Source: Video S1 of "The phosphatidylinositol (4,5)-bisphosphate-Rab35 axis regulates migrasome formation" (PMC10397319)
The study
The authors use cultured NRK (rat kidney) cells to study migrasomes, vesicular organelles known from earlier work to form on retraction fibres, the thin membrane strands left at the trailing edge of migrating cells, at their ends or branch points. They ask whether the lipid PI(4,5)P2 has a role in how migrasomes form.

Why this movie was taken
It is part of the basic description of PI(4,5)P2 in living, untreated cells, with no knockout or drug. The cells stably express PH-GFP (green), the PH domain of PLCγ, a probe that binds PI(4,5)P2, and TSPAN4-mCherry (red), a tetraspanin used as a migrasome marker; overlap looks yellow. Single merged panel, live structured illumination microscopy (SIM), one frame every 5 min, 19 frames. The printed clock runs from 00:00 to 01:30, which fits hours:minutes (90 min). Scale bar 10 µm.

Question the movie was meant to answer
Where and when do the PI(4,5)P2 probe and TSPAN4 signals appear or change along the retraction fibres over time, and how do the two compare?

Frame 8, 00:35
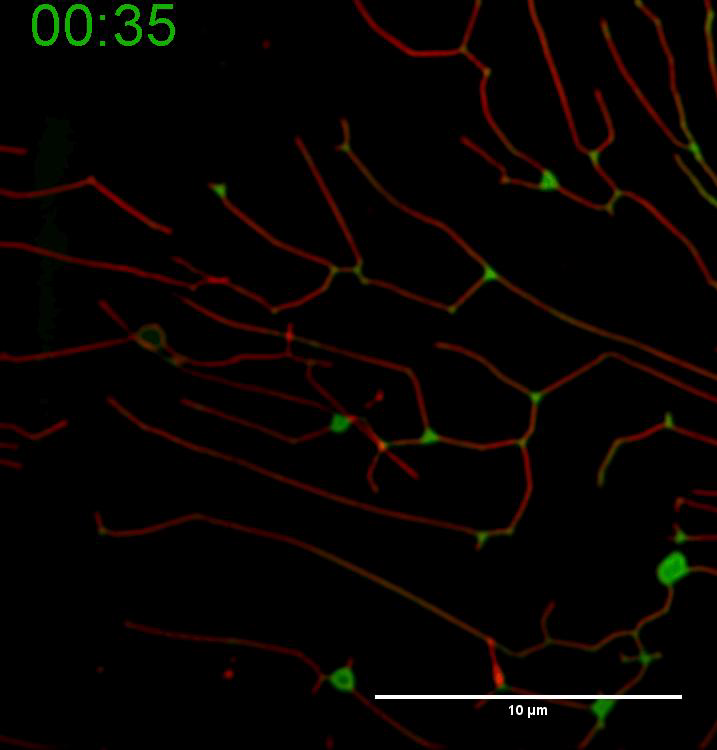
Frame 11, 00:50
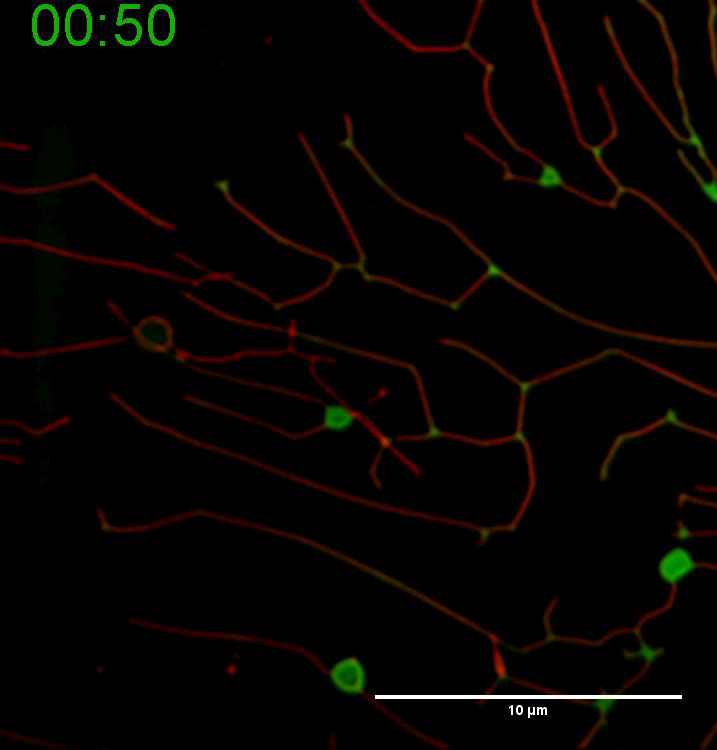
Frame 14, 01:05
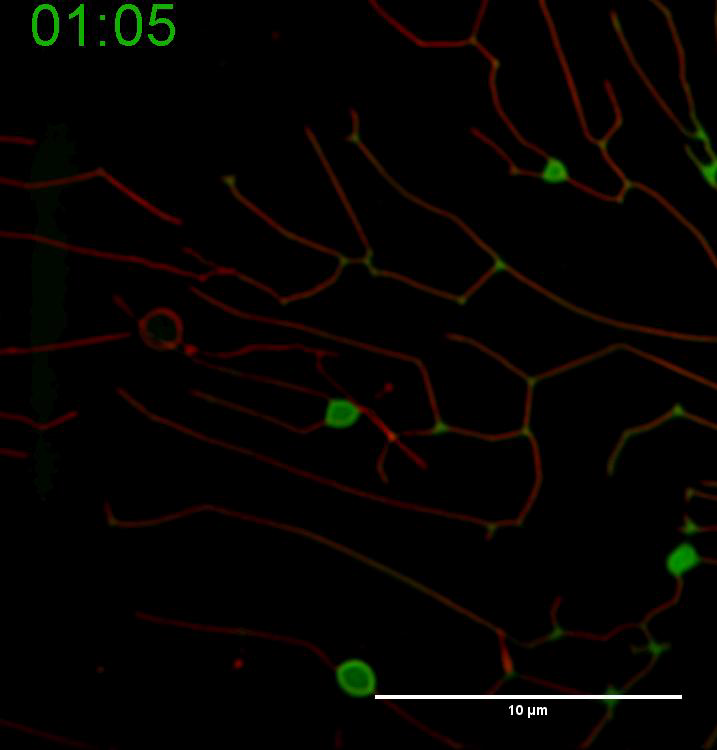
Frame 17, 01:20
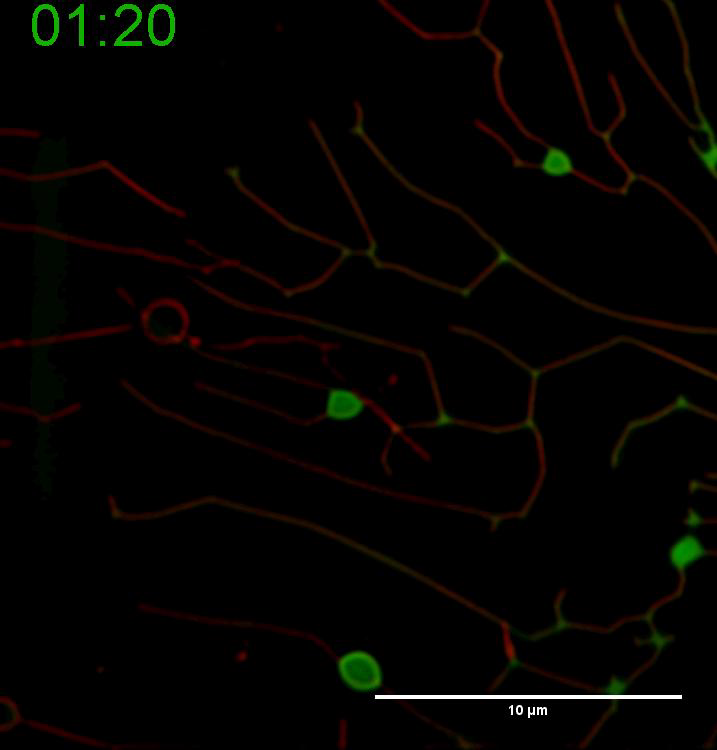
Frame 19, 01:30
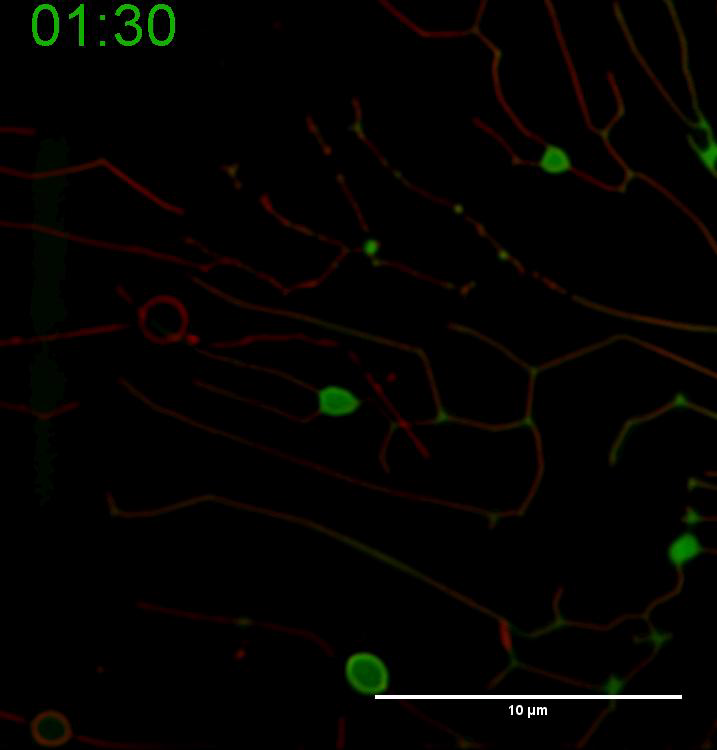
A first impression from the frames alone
One body loses PH-GFP from rim and interior together while it widens; the others keep it. Frames: the ring's total PH-GFP is steady to 00:50 and then falls strongly on rim and inside alike, leaving a faint patch, while TSPAN4 persists. The lowest and upper bodies stay PH-GFP-rich to 01:30. Inference: PI(4,5)P2 hydrolysis alone should move the probe from rim to lumen, so loss from both suggests export, leakage through a permeable membrane, or degradation. Swelling plus loss of contents would fit a body becoming leaky. This bears on whether the apparent PI(4,5)P2-to-TSPAN4 exchange is lipid turnover at all.

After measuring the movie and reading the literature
A swelling migrasome fades; leakage not shown
One of five measured vesicles left by migrating cells swells while its PI(4,5)P2 probe fades from rim and interior together, but a clipped black level in the movie plus dilution of a sealed vesicle predicts most or all of that fading, so leakage or lipid loss is not shown.

What was not tested comes first. Whether the ring lost probe needs unclipped green data or an inert lumen marker; neither exists here. Everything below concerns one ring.

What is seen. In 1 of 5 measured migrasome bodies, displayed PH-GFP is level to 00:50 and then falls 6.4-fold by 01:30, on rim and inside alike, while the TSPAN4 rim hardly changes and the body widens from 1.02 to 1.40 um. Three of the other four gain green; the fourth, at the right edge, loses about 41% while shrinking, so "the others keep it" is a little too strong. Bleaching or focus cannot explain a 6-fold fall in one body with a steady sharp red rim. The faint green left at the end lies in line with a fibre and is probably not contents.

What it means. The first reader reasoned that joint loss excludes lipid hydrolysis alone, so the probe must leak, be exported or be degraded. No transfer from rim to lumen is seen, so the first step stands. The second omits dilution and display. The ring grew where a dim cell had been, and its green at 00:50 is only about 15 of 255. Green background is exactly zero, and weak green fibres look far narrower than bright ones. Red fibres rescaled to equal dimness do not, even after compression, and subtracting a known floor from them reproduces the narrowing. So a floor of several grey levels, fitted near 9, has been removed from green. With a floor of 6 to 10 levels, the lumen content at the end is 0.9 to 1.2 of that at 00:50; a floor of 4 gives 0.69, none gives 0.10.

Measurements against this. The floor is rough. Frame 17 lies below the model. Starting at frame 10 favours a smaller floor, 4, with a poorer fit. The rim fits at 7-8 only if bound probe dilutes with volume, not area. Some true loss may be added. One fibre contact parts just before the fall, which suits a leak as well as an end of supply.

Other movies. None carries PH-GFP, so repetition is 0 of 2 opened and untestable. The S2 ring keeps PIP5K1A-GFP. Rab35 falls on 2 of 3 S5 bodies, uncontrolled for bleaching.

In print. The paper uses the movie for order of arrival; its Fig. 1e already plots a partial late PH decline with TSPAN4 kept. Figs S1-S6 hold no matching experiment. Reviews already state that mature migrasomes rupture or leak.

Verdict. The fading is real on screen in one ring; probe loss is not established. Dilution below a clipped display floor is likeliest (65%), leakage 15%.

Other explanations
1) Slow leak through a permeable membrane, alone or on top of dilution, about 15%: one fibre contact parts about 00:45-00:55, just before the fall (gap red 34 at frame 8, 14 at 10, 6 at 12, 1 at 16-19); rim and lumen fall together; TSPAN4 stays. Against: measured floor accounts for most or all of the fall, and the ring stays round and keeps growing. Untested: no soluble marker or dye.
2) Drain-back through the remaining lower-right link, about 7%: red there stays 23-40 and the green streak lies along it; no flow was measured.
3) PI(4,5)P2 hydrolysis with dilution, about 5%: hydrolysis alone should lower rim/lumen; it is steady or higher until frame 18. A mixture is not excluded.
4) Proteolysis or GFP damage inside the body, about 5%: no test possible.
5) Bleaching or focus, about 3%: red rim sharp and steady, left-fibre green 1.9 to 2.1 and three bodies gain. The right-hand body's 41% fall, and the drop in central-net green (99k to 65k), show some green decline elsewhere, but far less than in the ring.

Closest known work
Nearest: PMC10397319 (opened, source), Fig. 1e: late average PH decline with TSPAN4 kept; differs in being partial, in averages, with no rim/lumen split. PMC9786993 (opened): review stating that mature migrasomes can rupture or become leaky; the same idea as the first reader's, no PH probe. PMC11473597 and PMC9023195 (opened): reviews, detached migrasomes rupture or leak. PMC9950420 (opened): swellings on fibres recruit TSPAN4 and survive tube rupture; no luminal probe loss in passages read. PMC11103717 (opened): protocols listing the PH probe. PMC11291916, PMC11977381 (opened): secretion by vesicle fusion, not loss of cytosolic probe. Left as new: only one ring's time course, and it does not need a new process.

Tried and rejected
Bleaching and focus as main cause. Saturation in the ring: none. Pure dilution with no floor: rms 3.5. Narrowing from dimness, rounding or JPEG compression: not reproduced. Rim-to-lumen transfer: not seen. First segmentation included outside pixels and attached fibre, replaced by circle fit. Near-ring fibre box green rose late (4.9 to 6.6-7.8) because fibre entered the box or mask, so only the left fibre is quoted as local control, and it is itself close to the floor. S5 Rab35 fall not accepted as a repeat.

